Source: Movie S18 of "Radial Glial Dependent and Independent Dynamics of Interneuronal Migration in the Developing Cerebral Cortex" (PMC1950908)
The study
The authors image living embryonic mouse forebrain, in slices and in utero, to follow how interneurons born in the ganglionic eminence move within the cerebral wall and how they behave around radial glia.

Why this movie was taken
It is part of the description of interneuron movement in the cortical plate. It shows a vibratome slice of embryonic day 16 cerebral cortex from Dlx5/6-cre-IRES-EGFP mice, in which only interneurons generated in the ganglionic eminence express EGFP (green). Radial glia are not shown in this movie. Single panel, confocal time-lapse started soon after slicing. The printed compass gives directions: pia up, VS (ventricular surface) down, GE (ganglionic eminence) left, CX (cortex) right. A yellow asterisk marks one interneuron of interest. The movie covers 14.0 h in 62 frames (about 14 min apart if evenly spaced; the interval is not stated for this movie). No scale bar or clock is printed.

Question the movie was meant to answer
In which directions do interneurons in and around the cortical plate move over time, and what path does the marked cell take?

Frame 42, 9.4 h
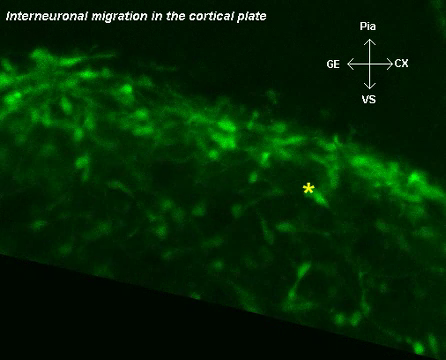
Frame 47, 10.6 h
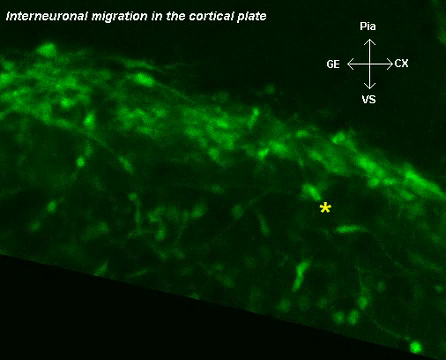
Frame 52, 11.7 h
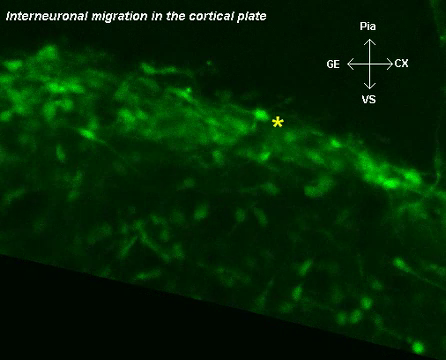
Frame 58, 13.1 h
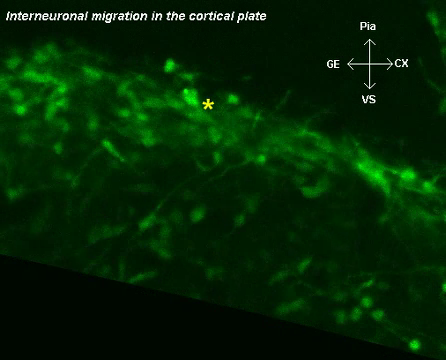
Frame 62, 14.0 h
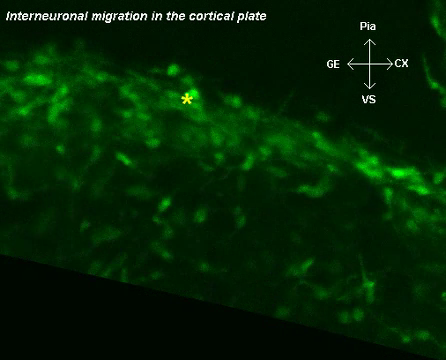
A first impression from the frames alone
An ascending interneuron may meet another cell head-on and back down its own track. Seen: at 10.6–11.0 h a soma lies low on a long oblique process while a second small swelling sits on the same line at the band's edge. The soma climbs to the band by 11.5–11.7 h and becomes one compact body beside a stationary cell. From about 12.2 h a single soma descends the same line and by 14.0 h is back very near where the ascending soma began. In the later frames I see no soma continuing from the meeting point into the band. The notes favour two cells exchanging places. The matching start and end positions and the lack of an emerging second soma make a rebound by one cell at least as plausible (inference). Head-on contact followed by retreat would be contact-dependent repulsion on a shared path; a true swap would mean two cells pass on one track. Neither is explained by the background.

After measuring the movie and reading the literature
Two migrating neurons meet; bounce not shown
In one event, two migrating inhibitory neurons meet head-on on a thin track in an embryonic mouse brain slice; passing by each other fits slightly better than one bouncing back, but one-colour images without depth cannot decide.

The test this claim needs, knowing which cell is which after they overlap, cannot be run: there is one colour and no depth. What follows concerns one event.

Interneurons in the cortical plate move both toward the pia and toward the ventricle, so meetings on shared paths are expected. The first reader suggested that a climbing cell hit another and backed down.

The meeting is real. A kymograph shows a soma climbing from s = 119 to 80 px between frames 47 and 51 while a second body moves down toward it from the band. They overlap in frame 52, and a bright body then travels down the line to s = 117 by frame 62. Drift is 0.5 px or less.

Two parts of the description fail. The upper body was already descending, so a body leaving downward needs no reversal. And the band side is not clearly empty: a faint elongated body appears there in frames 53-54 and stays. The return to the start is also partial, because the climber can be traced, dimly, from deeper.

I favour two cells passing, at about 50%. The bright body leaves at 4.0-6.5 px/frame, nearer the descender's speed than the climber's. The same kymograph method gives a matching X for two resolved cells that pass in Movie S17. Movie S4 shows opposed interneurons passing at a labelled glial strand, perhaps the same event as S17, and Fig. 7C seems to show it in utero.

Several measurements go against this. Fitting frames 48-51 predicts the faint body's position well, but other windows miss by up to about 21 px. Similar faint signal lay at that spot in frames 38-41, before the meeting. The faint body carries roughly 40% of the climber's signal, and the descending body is brighter than either cell was before. A mutual rebound (about 22%) or one cell drawing in a swollen process before its nucleus moved (about 18%) therefore remain possible. A rebound would need both cells to reverse.

The paper does not mention this pair and counts turn-backs only after radial glial contact. Contact repulsion of interneurons is described for oligodendrocyte precursors, and brief reversals occur in control interneurons. My searches found no interneuron-interneuron rebound, and this single event is not good evidence for one. Contact and cause are untested. It is best filed as probable two-way traffic, of a kind the source paper already shows.

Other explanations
1. Mutual rebound, about 22%. For: same start and end lines; identical cells cannot be told apart; the band-side body is not securely the climber. Against: the upper body was moving too and no body stays at (90,137) after f54, so both cells must reverse, and the slower outgoing speed fits the descender better. A one-cell bounce off a stationary partner is poorly compatible for the same reason.
2. One descending cell whose leading-process swelling retracts into the soma before nucleokinesis, about 18%. For: a thin process joins the bodies in f46-50; f54 looks two-lobed; f55-58 is brighter than either body; the band-side spot has a precedent in f38-41, so no second soma need emerge; the paper describes pre-somal swellings. Against: the lower body is soma-sized, has similar flux to the upper (7-8k each) and lies about 65-75 px away.
3. Climber leaves on another branch, about 6%: a dim soma at (97,152) appears by f60 on a process from the lower left; more likely a third cell.
4. Drift, splice or display artefact, about 4%: near-zero drift and no repeated frames.

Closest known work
Nearest: PMC1950908 (source, opened by passages and figures). Same: opposed interneurons using one strand and passing (Movie S4). Differs: glial strand labelled, cells resolved. What is left as new is only one more, less resolved, head-on meeting.
PMC9339236 (opened): commentary on oligodendrocyte precursors repelling interneurons on contact, with process retraction, polarity change and retreat. Same behaviour as the proposed rebound, different partner cell.
PMC11412908 (opened): frequent short polarity reversals in control MGE cells, so reversal need not mean contact.
PMC3236753 (opened, but my search words returned only a reference list; judged from its abstract): multidirectional marginal-zone migration in neonates.
PMC9642031, PMC8152951 (not opened, search openings only): protocadherins and interneuron migration or spacing.
Contact repulsion among Cajal-Retzius cells is recalled from memory and not found by search: a lead only.

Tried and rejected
Automatic tracker with reversal and head-on detector on five movies: 0 reversals in the main movie, but it missed the known S18 event, so its counts are not used as negatives; it only pointed to the S17 pair, then checked by eye and kymograph. Flux accounting: inconclusive, partly against a clean swap. Linear extrapolation as proof of a swap: weakened by its dependence on the fit window. The idea that the climber is the soma at (125,162) in f35-37 that sank and returned: too dim in f41-43 to claim.

